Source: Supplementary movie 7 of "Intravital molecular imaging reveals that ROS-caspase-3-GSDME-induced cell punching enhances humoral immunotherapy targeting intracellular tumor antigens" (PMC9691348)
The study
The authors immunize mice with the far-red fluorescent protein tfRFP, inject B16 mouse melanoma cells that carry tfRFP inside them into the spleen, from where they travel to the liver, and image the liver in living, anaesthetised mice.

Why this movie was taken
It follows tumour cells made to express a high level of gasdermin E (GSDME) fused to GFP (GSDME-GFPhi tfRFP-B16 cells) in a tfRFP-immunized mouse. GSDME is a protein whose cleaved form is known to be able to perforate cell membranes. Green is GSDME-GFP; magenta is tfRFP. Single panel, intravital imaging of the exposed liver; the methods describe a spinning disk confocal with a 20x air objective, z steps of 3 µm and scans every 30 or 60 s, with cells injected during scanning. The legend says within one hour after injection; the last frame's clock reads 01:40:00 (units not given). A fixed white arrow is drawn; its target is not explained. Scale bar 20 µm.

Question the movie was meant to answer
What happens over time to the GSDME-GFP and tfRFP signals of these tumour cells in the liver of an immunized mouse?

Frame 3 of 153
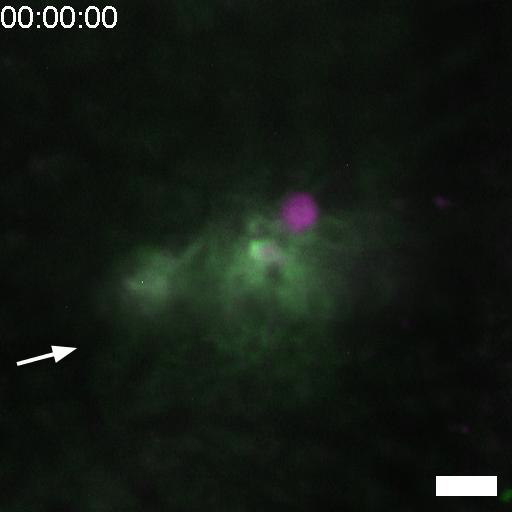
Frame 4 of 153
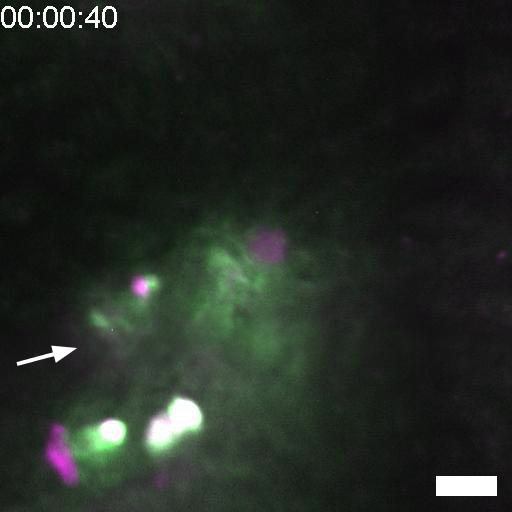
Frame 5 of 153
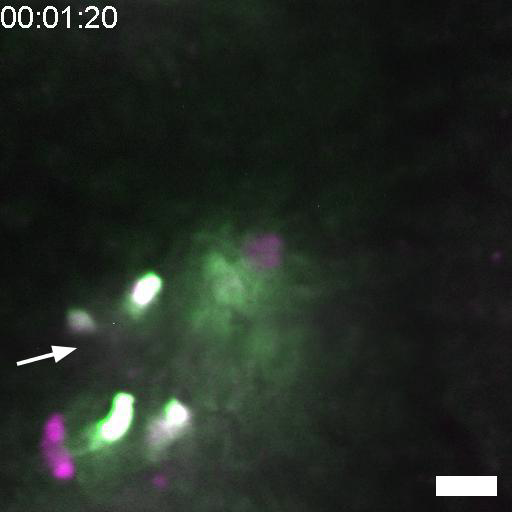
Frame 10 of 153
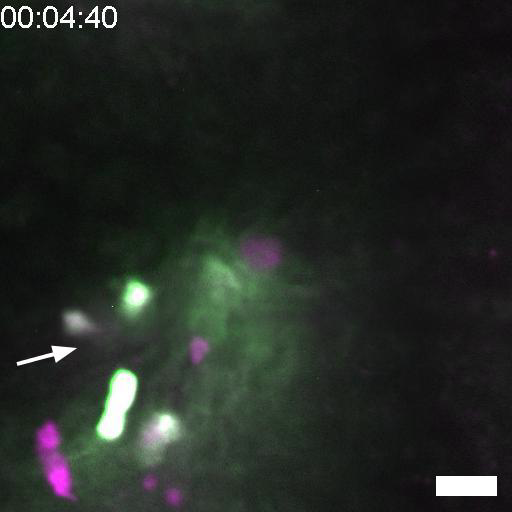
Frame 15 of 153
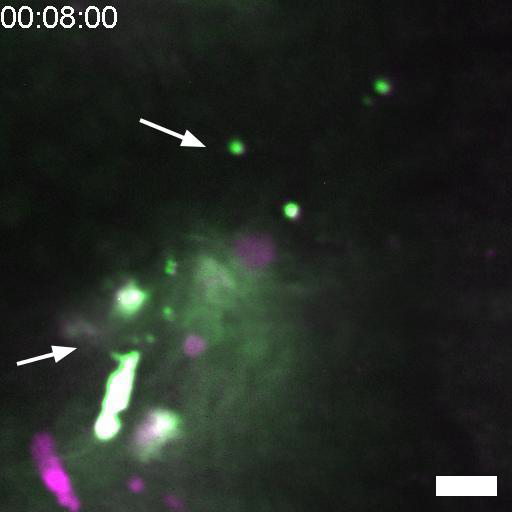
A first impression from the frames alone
Tumour fragments that stop in the sinusoids within the same interval lose GSDME-GFP abruptly, one after another, and leave small tfRFP spots. Seen: spheres of about 3.5-5 µm appear together at 00:06:00 in tissue that held no such bodies, and three stay put. The largest, nearest the haze, loses GSDME-GFP first and is only a dim tfRFP smear at 00:10:00, while the sphere at the arrow and the far one are still dim for GSDME-GFP; those lose it by about 00:11:20-00:12:40. Spots of about 2 µm with tfRFP remain for a long time. Known: sinusoids are often about as wide as or wider than these spheres, so simple jamming does not easily explain arrest; Kupffer cells capture particles from flow. Inference: a shower shed upstream may have been captured by adhesion, then either quenched in acidifying phagosomes or opened by pores. Staggered, sphere-by-sphere loss argues against bleaching or a single focus change. tfRFP dims too, so this is not loss of GSDME-GFP alone.

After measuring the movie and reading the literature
Tumour fragments lose green, leaving red specks
In the liver of one vaccinated mouse, three small tumour-derived bodies that had stopped together lost their green protein within about five and a half minutes, and each left a red speck of the vaccine protein, which may mean they leaked while antibody held the red protein back, though leakage was not tested.

No dye entry, antibody or macrophage label exists in this movie, so why the green protein disappears is untested. What can be seen is as follows.

Three tumour-derived bodies, about 3.5-5.5 um wide, appear together at 00:06:00 where nothing was measurable before, and stay in place. Their origin upstream is not seen. All three lose GSDME-GFP: the near one is at 5% by 00:10:00, the other two at 5% or less by 00:11:20. The near one is first, as the reader said, but the spread is only about 80 s. Only the sphere at the arrow is nearly free of clipping: flat for five frames, then falling over four at constant width. The other two are clipped early, so their abruptness is partly a display effect, and the far one is touched by other bodies at frame 14.

A body about 8 um away keeps its green until frame 26, and the field shows no step, so bleaching or a global focus change does not explain the loss. That body then disappears in one interval and leaves no red spot, so residue was left by 3 of 4 tracked bodies.

The red signal is suggestive. Its peak rises as green ends in two of three spheres (58 to 186; 57 to 143). Total red clearly recovers in only one, after a one-frame dip. Early red may also contain bleed-through. A long cell nearby loses green and keeps red beads. In a non-immunized mouse, one sphere faded with no speck, but that is one object of another cell line. Movie S2 gave no clean repeat.

I favour leakage with antibody-held tfRFP at about 55%, because the paper shows IgG on such specks elsewhere and no membrane dye. Capture by Kupffer cells with acid quenching fits the constant-width dimming equally well and stays at about 25%; washout or focus exit of the fragment, with a remnant, at about 15%. Gasdermin, complement and shear cannot be separated.

The source already states disruption, loss of GSDME-GFP and tfRFP microparticles for this movie, and Fig 6F shows spheres at 8 min and specks at 14 min; the movie has an arrow on the middle sphere. What remains new is timing in three detached bodies from one mouse and the red tightening in two. This is a small extension of the authors' own account.

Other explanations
1. Capture by Kupffer cells and quenching of GFP in acid compartments, about 25%. For: arrest in place; uniform dimming at constant width fits quenching as well as leakage; a compact red residue is what a more acid-tolerant red protein would leave (pKa of the pair not found). Against: in the near sphere red spreads and then gathers (one frame). Weak evidence: at 1 h whole-cell uptake was similar in immunized and non-immunized mice (Fig 8D), but fragments were not counted.
2. Washout or exit from focus leaving an adherent remnant, about 15%. For: other green bodies come and go between frames, the 8-um neighbour vanished in one interval, and no z-stack is available. Against: graded dimming at fixed place and width in the arrow sphere.
3. Bleaching, gain change or one field-wide focus change, under 3%: against it, the stable neighbour and steady field.
4. Residue is a different, pre-existing spot, under 3%: nothing at the sites in f8-11. A new unrelated spot arriving at all three sites is unlikely but not formally excluded.

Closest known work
PMC9691348 (source, opened): nearest. It already reports cell disruption, loss of GSDME-GFP and formation of tfRFP microparticles for this movie, and shows the spheres in Fig 6F. Left as new: timing in 3 detached bodies, and a red peak rising as green ends in 2 of them.
PMC5585239 (opened, passages): Kupffer cells tear GFP+ fragments off antibody-coated iNKT cells in liver; same organ and antibody setting, but a surface target and macrophage tearing. Fragment lysis was not found in the passages read.
PMC12376581 / PMC11042361 (abstracts only): tumour cells shed nuclei-free fragments under shear in microfluidic bifurcations; same kind of fragment, not in vivo.
PMC5048169 (abstract only): Kupffer-cell phagocytosis of antibody-coated B cells in liver.
PMC10611922, PMC5682879 (abstracts only): protein release in pyroptosis; permeability separable from lysis.
The lung study of 5 um tumour vesicles, cited in the source as ref 49, was not found or opened.

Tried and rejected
Bleaching, gain, field-wide focus: rejected. Strong staggering: rejected, spread about 80 s with a shared onset in 2 of 3. 'Abrupt' loss: not established for 2 of 3 because of clipping. General disperse-then-condense claim: narrowed to a peak rise in 2 of 3 and a clear integrated recovery in 1 of 3. Movie S2 isolated sphere as a replicate: rejected, since it disappears between f180 and f181, a dim speck was already beside it, and a displaced object appears at f184. Acid test by pKa: search gave nothing for KatushkaS158A. Red inside green bodies may include bleed-through or display mixing (R/G about 0.3 in green-only bodies), so the early red fall in all three cannot be read as pure tfRFP loss; the later spots have no green. Movie S5: opened, no GSDME-GFP, not used.

